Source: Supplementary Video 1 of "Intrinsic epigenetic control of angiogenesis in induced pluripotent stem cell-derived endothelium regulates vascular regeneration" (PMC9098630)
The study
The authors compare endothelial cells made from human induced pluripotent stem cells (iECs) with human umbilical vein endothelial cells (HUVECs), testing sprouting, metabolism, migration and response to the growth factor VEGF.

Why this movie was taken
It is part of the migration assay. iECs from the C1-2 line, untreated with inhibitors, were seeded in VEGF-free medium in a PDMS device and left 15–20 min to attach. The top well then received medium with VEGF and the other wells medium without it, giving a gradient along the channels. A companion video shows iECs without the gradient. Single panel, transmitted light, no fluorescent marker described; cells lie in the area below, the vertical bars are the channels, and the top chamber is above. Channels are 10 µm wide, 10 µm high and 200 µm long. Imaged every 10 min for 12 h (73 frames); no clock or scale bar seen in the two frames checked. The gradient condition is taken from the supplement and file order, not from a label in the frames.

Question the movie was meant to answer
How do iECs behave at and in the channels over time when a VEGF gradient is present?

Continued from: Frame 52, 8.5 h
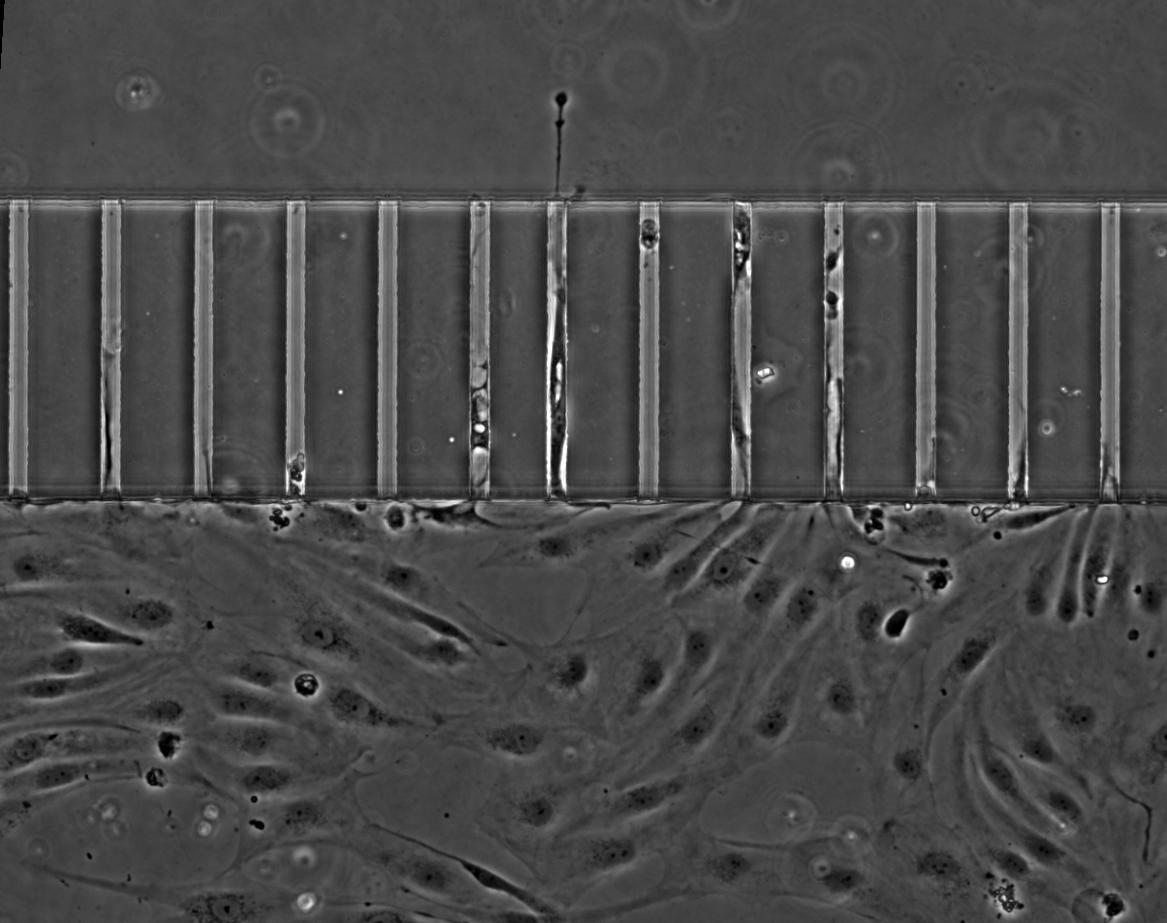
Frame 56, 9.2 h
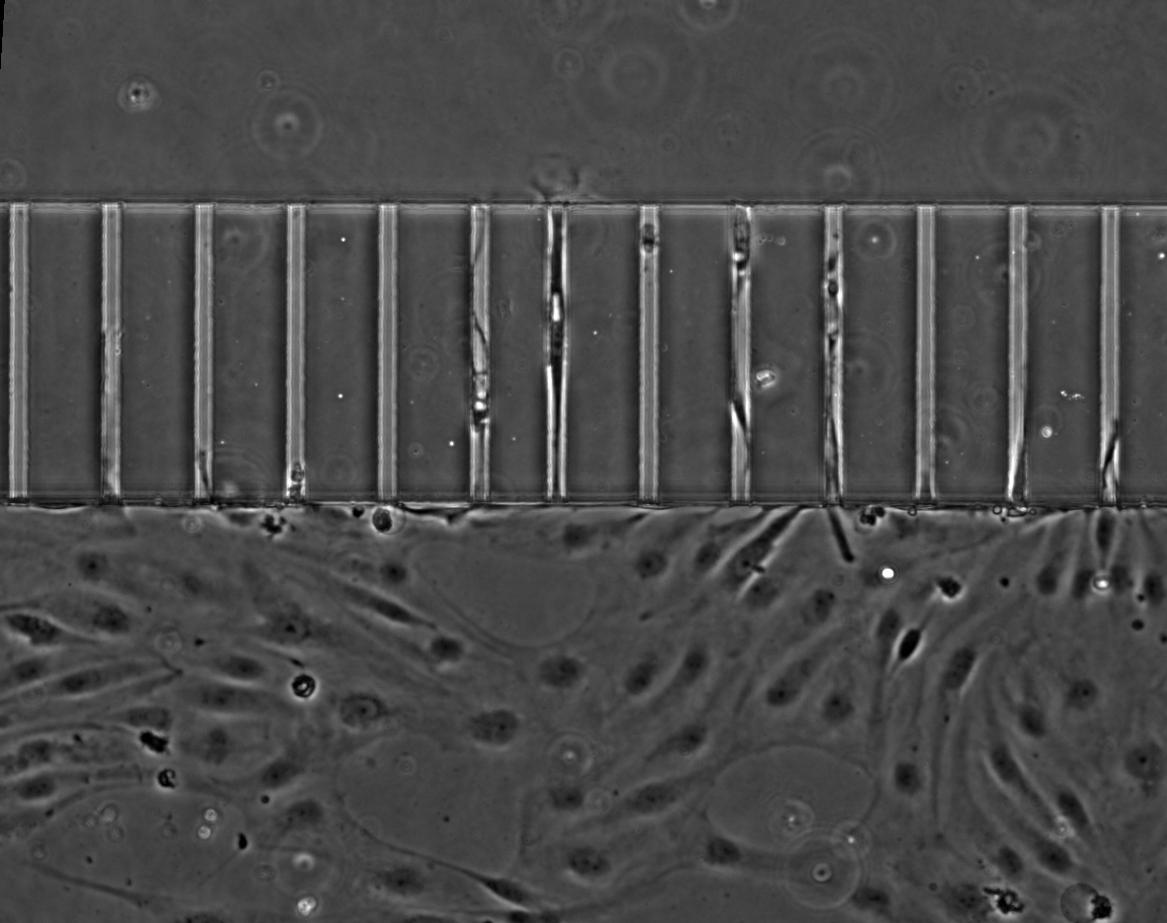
The middle-tunnel iEC is now moving its whole body through confinement. Its bright inclusion travels about 45 µm toward VEGF, most of that in the last 20 minutes, while its bulk leaves the entrance and a tapered tail still reaches back to it, as expected when the body is pulled forward before the last rear adhesions let go. Its old thread in the VEGF chamber shortens and is gone by 9.0 h, then a broad ruffled lamella fans from the exit. This supports replacement of the failing front, although the body is still inside.

Right of centre, the follower's rear clears the mouth by 9.0 h, while the first iEC remains parked at the exit. In the next tunnel, a cell's dark outside tail swings into line and roughly halves in length, probably reeled in by contraction. Its front meets the long-motionless dark lumps left near the VEGF side and shoves the lower one about 10 µm toward the exit, so those remains now move passively. Just left of the middle tunnel, dense contents move about 15 µm inward and a hair-thin process already stretches to the exit.

The far-right cell gains roughly 25 µm. The slender process on the left lengthens from about 100 to 135 µm, then slips back to about 110 µm. Commitment therefore remains cell-specific, despite the shared intended gradient.

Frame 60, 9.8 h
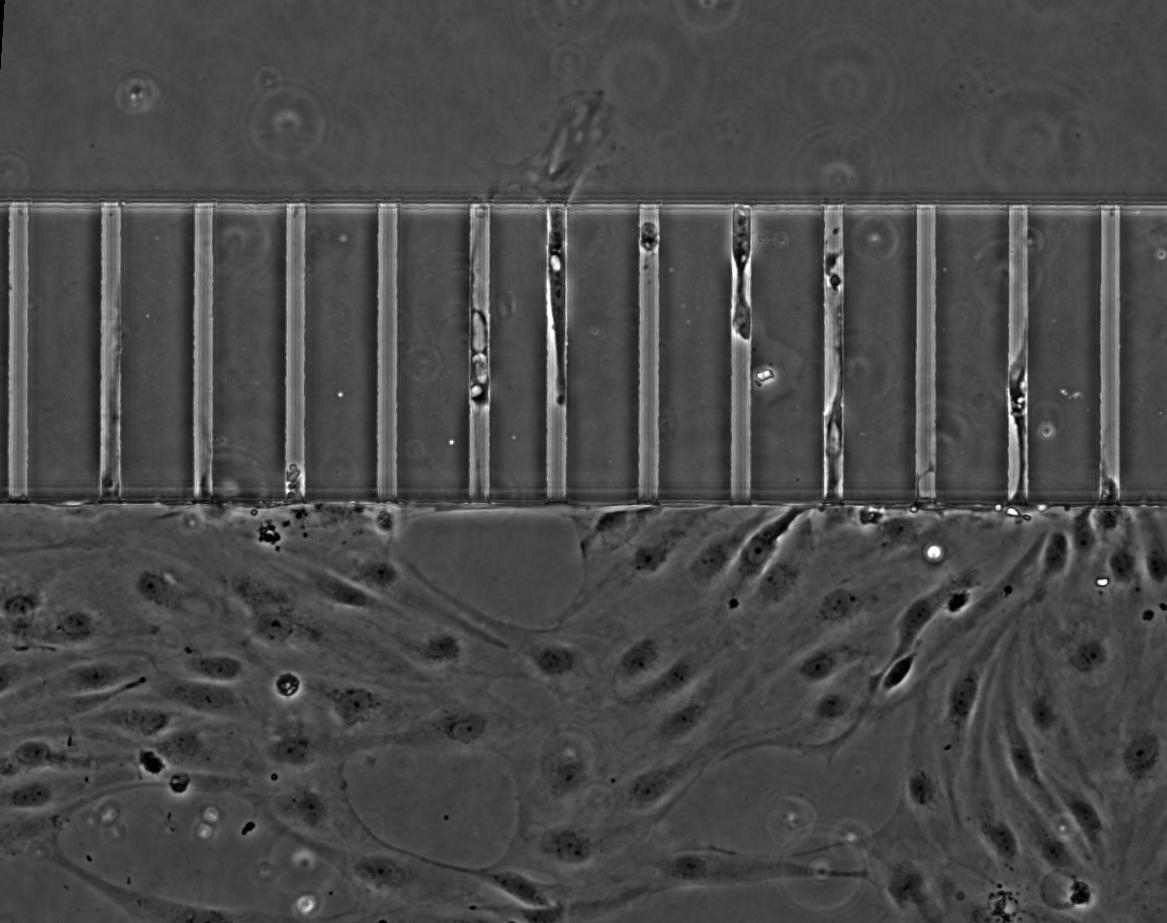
Several iECs now bring up their rears, the step that separates crossing from probing. In the middle tunnel, the new lamella narrows into a streaked, granular extension about 75 µm into the VEGF chamber, so cytoplasm is now leaving as well as membrane. Its rear stays low until 9.5 h, then jumps inward and ends nearly 70 µm from the entrance, consistent with adhesion release under myosin tension. Its bright inclusion still lies inside, so crossing is incomplete.

Right of centre, the follower's rear travels roughly 80 µm and its body packs behind the parked first iEC, which probably now obstructs it. In the next tunnel, the outside tail shortens steadily and is gone by 9.8 h.

Second from the right, a cell carries dense contents about 70 µm inside, while its far-right neighbour withdraws some 30 µm. Opposite choices next door argue against VEGF alone deciding commitment. Outside, gaps in the layer widen, perhaps through contraction or departing cells.

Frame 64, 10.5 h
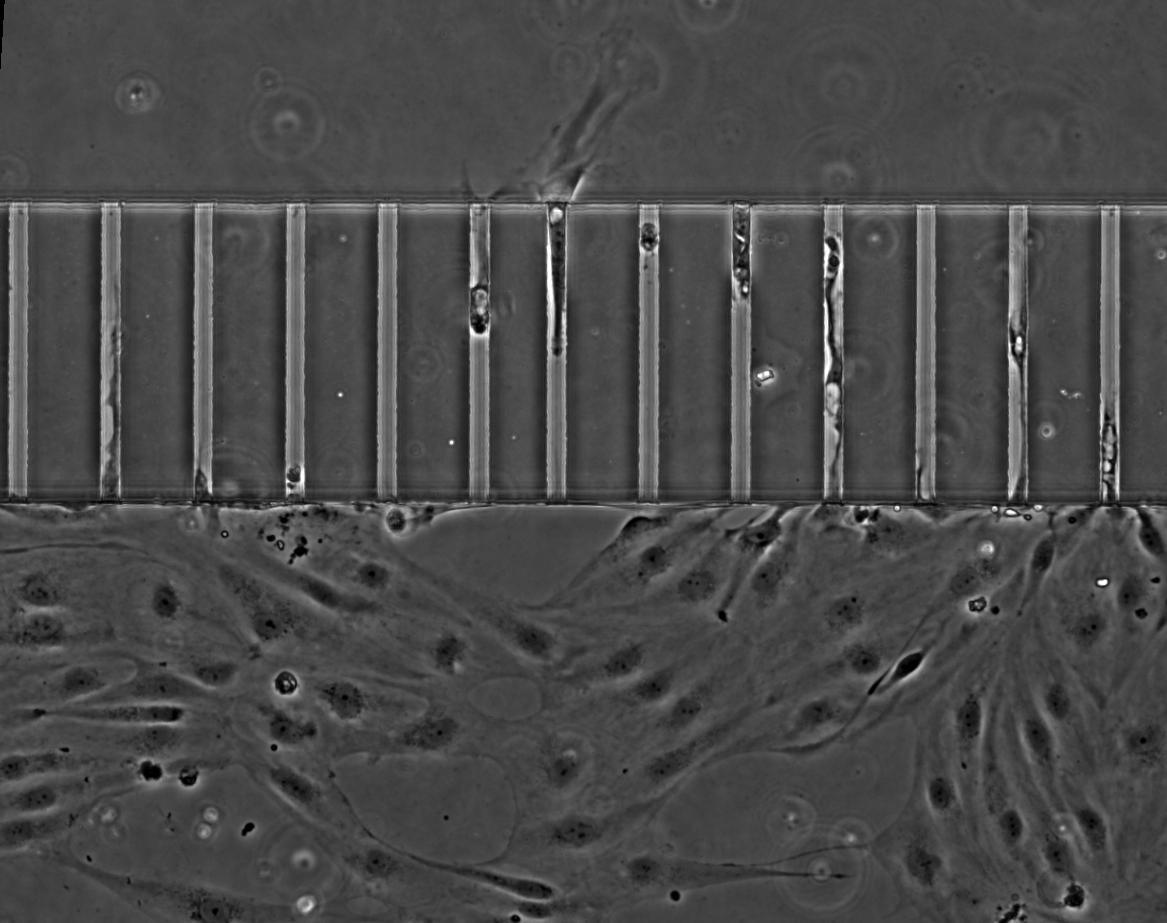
Rear contraction and forward transport now dominate in the occupied tunnels. In the middle tunnel, the iEC lengthens its extension from about 75 to 110 µm into the VEGF chamber, while its bright inclusion moves roughly 30 µm to just inside the exit and its rear follows by a similar distance. That coordinated travel suggests a well-anchored front, unlike the earlier beaded thread, but the dense body is still inside.

Just left of it, the long-stalled iEC draws its rear about 45 µm inward and compacts, mostly between 10.0 and 10.3 h, while fine processes emerge at its exit, probably its own new front. The follower right of centre packs tighter behind the first cell in steps. In the next tunnel, the iEC now spans most of the length and drives the inert dark lumps a further 15 µm toward the exit ahead of it.

The far-right iEC reverses its withdrawal and brings vesicle-rich contents about 65 µm inside. The slender left process holds beyond 100 µm and thickens near its base. The old left-hand leader shrinks further, consistent with deterioration. Outside, a spindle cell shifts its nucleus toward an entrance late, tail trailing. Channelward movement is stronger, but walls could still explain it.

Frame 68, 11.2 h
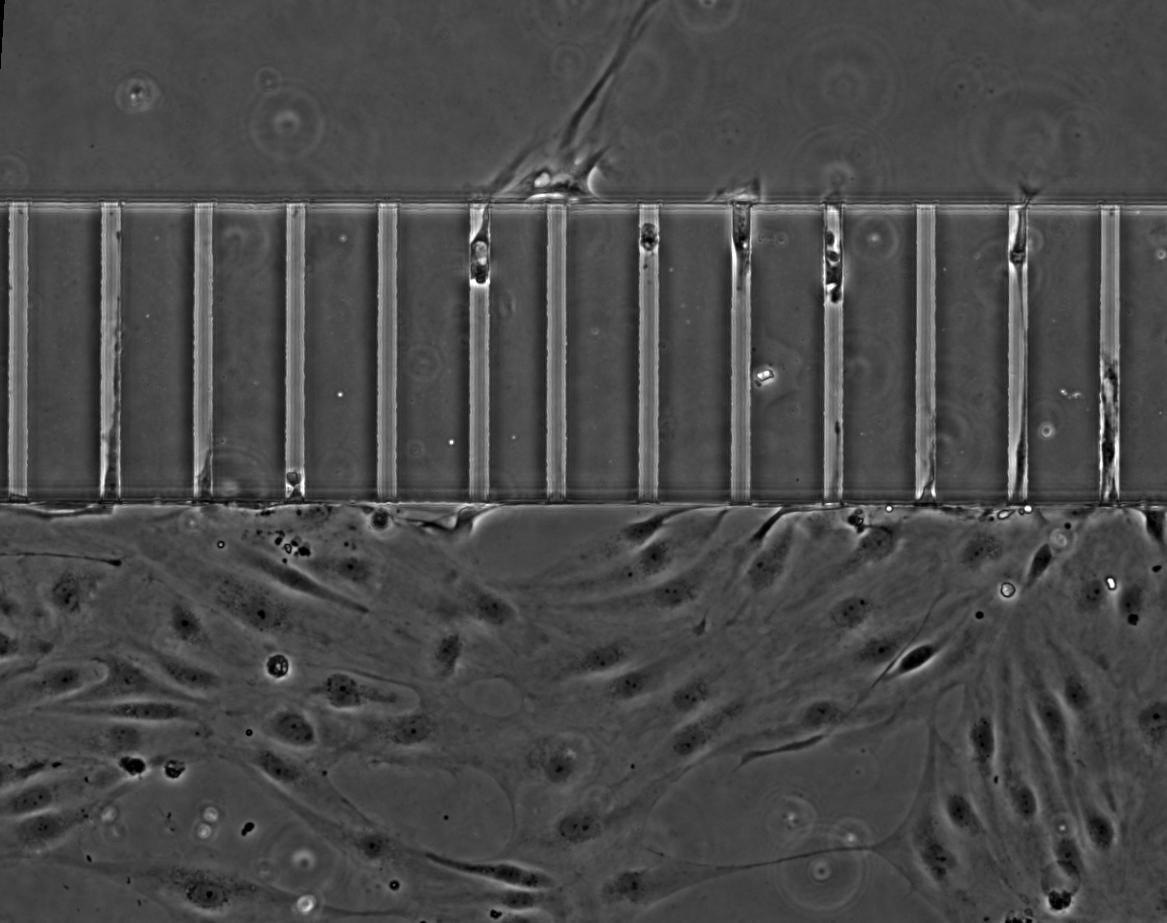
The middle-tunnel iEC completes the first full crossing in this movie, about 8 hours after its pale front first appeared. Its rear, roughly 100 µm short of the exit at 10.5 h, moves inward steadily and clears the tunnel by about 11.0 h. The body and bright inclusions now lie in the VEGF chamber behind a long, taut extension, so anchored protrusion and rear contraction have finally worked together.

Other cells approach the same step. Right of centre, a lamella fans from the exit by 11.0 h as packed contents move up, so the obstruction and deterioration I suggested were, at most, temporary. In the next tunnel, the dense rear travels about 85 µm, its thin tail breaking to leave a fragment, as expected when adhesions outlast the membrane's strength. Second from the right, the iEC carries its inclusion about 60 µm and sends out a tip, while a tail or follower remains behind.

Several fronts emerging together favour sustained travel toward VEGF, but cannot exclude wall guidance or crowding.

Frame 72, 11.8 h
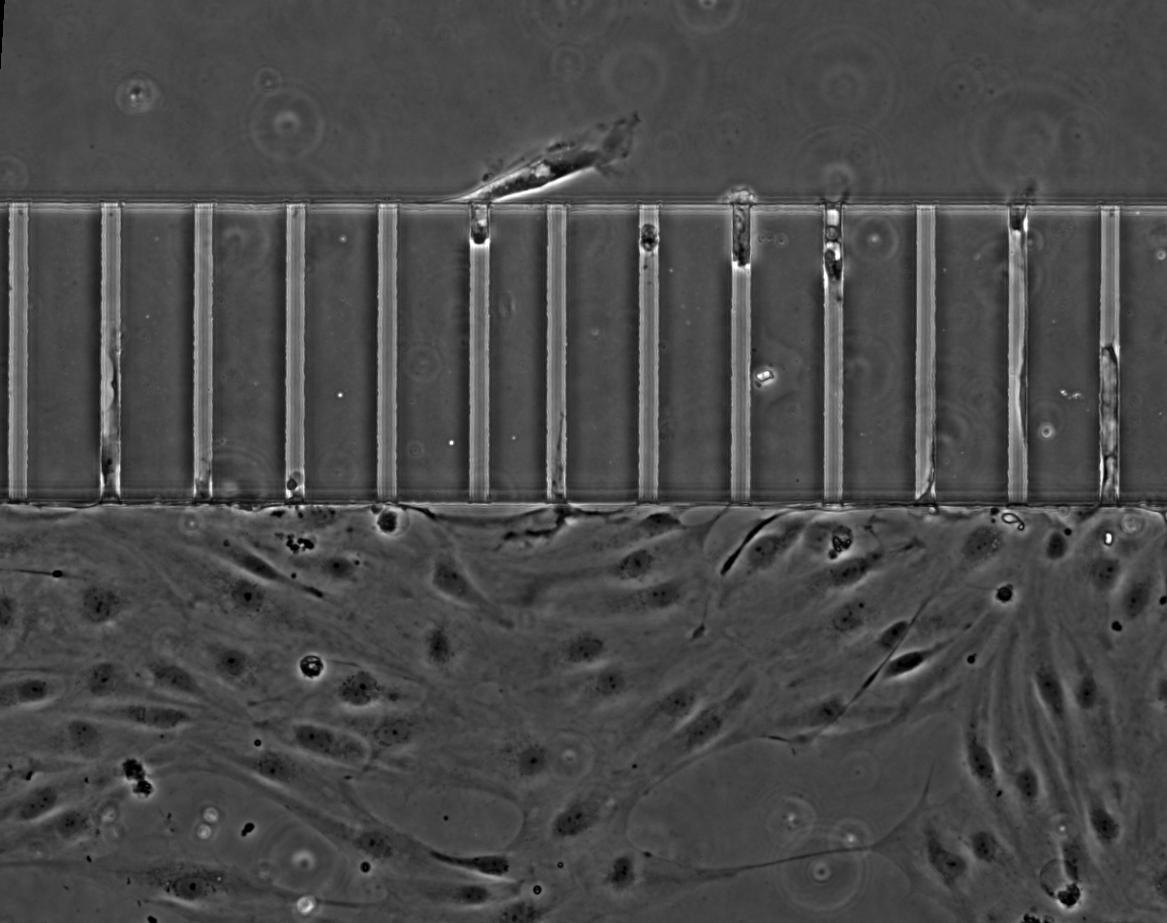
The first iEC to cross switches from bridging out of its tunnel to migrating freely. It keeps its long extension until 11.5 h, then draws it in over about 20 minutes and becomes a compact, polarised cell with a broad ruffled front. This front lies obliquely to the tunnels, so exit does not ensure travel straight toward VEGF.

The vacated tunnel is recolonised: a slender process appears at 11.3 h and reaches roughly 60 µm inside, while cell margins spread along the wall to its mouth.

Just left of it, the iEC's blunt rear advances about 25 µm. Second from the right, the cell packs its dense body against the exit and fans a ruffled front 30–40 µm into the VEGF chamber by 11.5–11.7 h, which then collapses by 11.8 h. Right of centre, the rear rounds up as its tail disappears, but the emerging lamella shrinks to a bleb-like cap. Two exits stalling in this way suggest that a front must anchor outside before it can pull the body through. The supposed tail fragment next door vanishes by 11.3 h; it may instead have been another cell's withdrawing process.

The leftmost occupant shortens its process as dense contents gather near the mouth, and the far-right cell's contents reach about 110 µm. Success remains cell-specific; proving VEGF's role still requires the no-gradient comparison.

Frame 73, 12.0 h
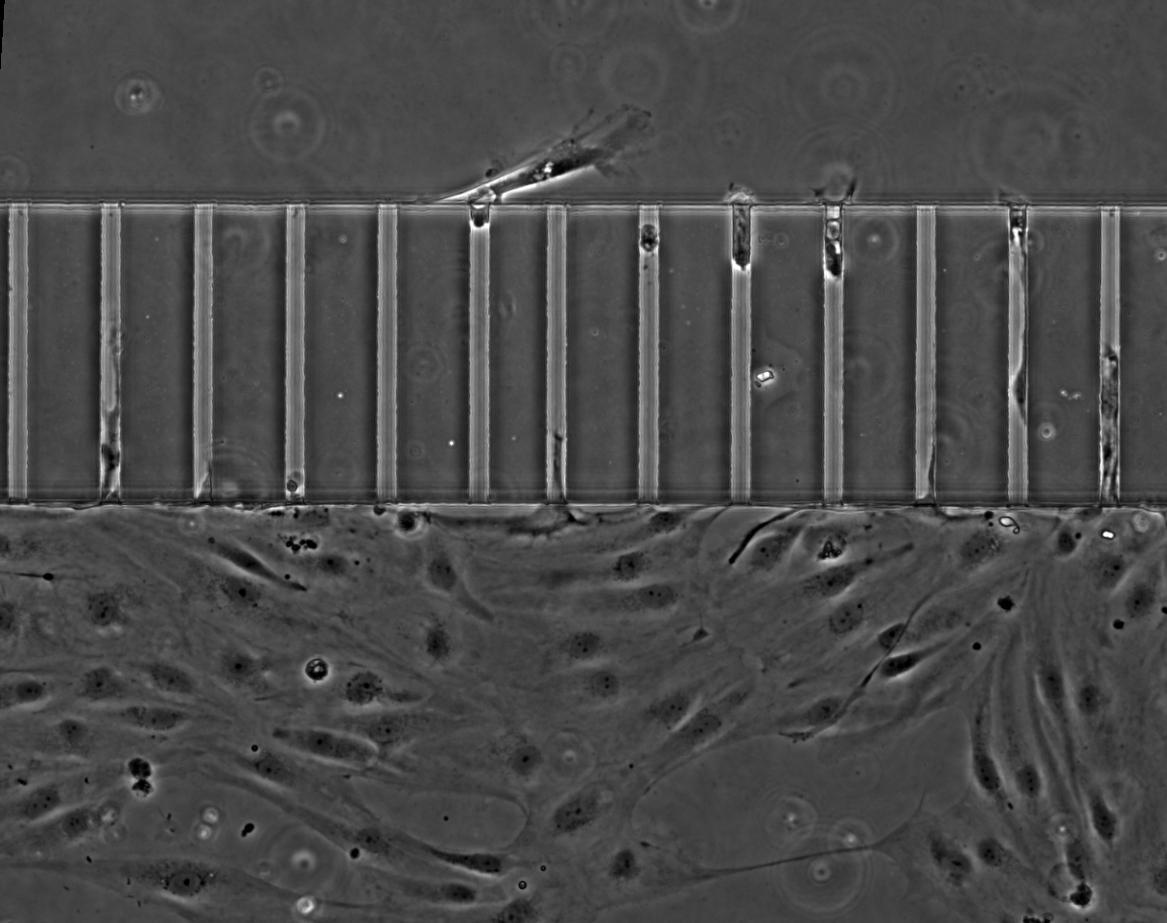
The iEC just left of the middle tunnel is close to completing its exit: its blunt rear advances about 12 µm in the final 10 minutes, while a rounded, bleb-like front emerges beside the first crosser. Myosin contraction and pressure are probably pushing cytoplasm out before adhesions can spread that front. Next door to the stalled right-of-centre cell, another iEC packs its rear inward and extends pointed processes on both sides of its exit. The stalled cell keeps its small cap and hardly advances.

The first crosser broadens and extends its ruffled front roughly 10 µm, still obliquely. Behind it, the new process in the vacated tunnel retracts about 15 µm, so recolonisation remains probing. The leftmost occupant shifts dense contents inward, and a follower's bulge becomes clearer second from the right.

Over 12 hours, one iEC clearly completes the passage and several reach the exits. Crossing thus depends on coordinated protrusion, adhesion and rear release, with frequent reversals; this movie alone cannot separate VEGF guidance from confinement.

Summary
Endothelial cells cross narrow tunnels here by sending a thin front ahead, bringing the body up later and finally freeing the rear; actin protrusion, adhesion and myosin contraction are the likely machinery, known from other work but not reported in this movie. At first (0–2.3 h) the iECs outside spread without a shared direction, while several entered tunnels and advanced unevenly. Between 2.3 and 6 h, entry was often reversed; the left-hand leader and far-right cell lost ground. Meanwhile the middle-tunnel iEC sent in a front at about 3 h that neared the exit by 5.2 h, leaving its bulk behind. Outside, cells lengthened and fanned toward two entrance regions by 5.8 h.

Rear release then became the main event. It occurred right of centre at about 6.2 h and in the middle tunnel at 9.5–9.8 h, after a thin, failing front had been replaced by a new one. The middle-tunnel iEC fully crossed by about 11.0–11.2 h, then migrated freely but obliquely. By 12.0 h, four other tunnels held cell bodies packed at their exits, two of them after an emerging front had shrunk back, while cells elsewhere were still probing or stalled.

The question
With a VEGF gradient intended, iECs enter the tunnels, probe, retreat, re-enter and sometimes travel through. Fronts passed about 55 µm in 11 of 13 tunnels, cell bodies reached the far end of five, and one cell crossed completely. In the companion without a gradient, cells also lined the mouths, yet only brief pointed processes of up to about 40 µm appeared in the first 3 h, no cell body travelled along any of the 13 tunnels in 12 h, and the far chamber stayed empty. Confinement, walls and an empty far chamber are therefore not enough to draw these cells in, and VEGF probably promotes entry and sustained travel.

Three limits remain. This is one field per condition, and cells were already inside several tunnels at the first frame of the gradient movie, although the first crosser and the cell second from the right entered later. More VEGF could raise motility or survival without steering. Individual behaviour is not uniformly directed: a cell starting near the VEGF side moved about 60 µm toward the cell chamber by 1.3 h, and neighbours made opposite choices (9.8 h). That early resident then lay almost motionless as two dark lumps from about 2 h, and from about 9 h was pushed toward the exit by a later entrant, whose body is the one packed there at 12.0 h. Uniform VEGF, a reversed gradient and repeats would separate steering from stimulation.

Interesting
1. Front arrival and body transport are separate steps: the middle-tunnel front neared the exit by 5.2 h, but the body cleared it only at about 11 h; fine processes also reached the exit well ahead of the bodies right of centre (5.7 h) and just left of the middle (9.0 h). Rear adhesion or nuclear squeezing may limit crossing. Moving the nucleus is a central difficulty in confined migration generally (PMC12867410), but in mesenchymal stem cells the nucleus deforms more in 3 µm than in 10 µm channels (PMC12140319), so adhesion may matter more here. I am confident of the delay, not its cause. Nuclear and adhesion labels, wider channels and myosin inhibition would test this.

2. Cells outside fan toward only some entrances (5.8 h), and the pattern later shifts (9.2 and 12.0 h). Traction from entering cells could align the layer, but the companion also forms patches of parallel cells, some perpendicular to the wall, without any entry, so crowding and cell–cell contact can align iECs by themselves. I am moderately sure of the alignment and unsure of its cause. Traction imaging, laser cutting of an entering cell and a fluorescent gradient tracer would help.

3. Confined iECs contain large, bright, rounded inclusions (2.3 and 5.8 h), and the middle-tunnel cell carries one through to the other side, so they are compatible with migration. They might be fluid-filled vacuoles; endothelial cells form intracellular vacuoles early in lumen formation (PMC7307772). Stress is the alternative: the left-hand leader, also rich in inclusions, broke into granular beads and shrank. The inclusions are clear; their identity is speculative. Dextran uptake, membrane and viability dyes, and comparison with HUVECs would distinguish these.

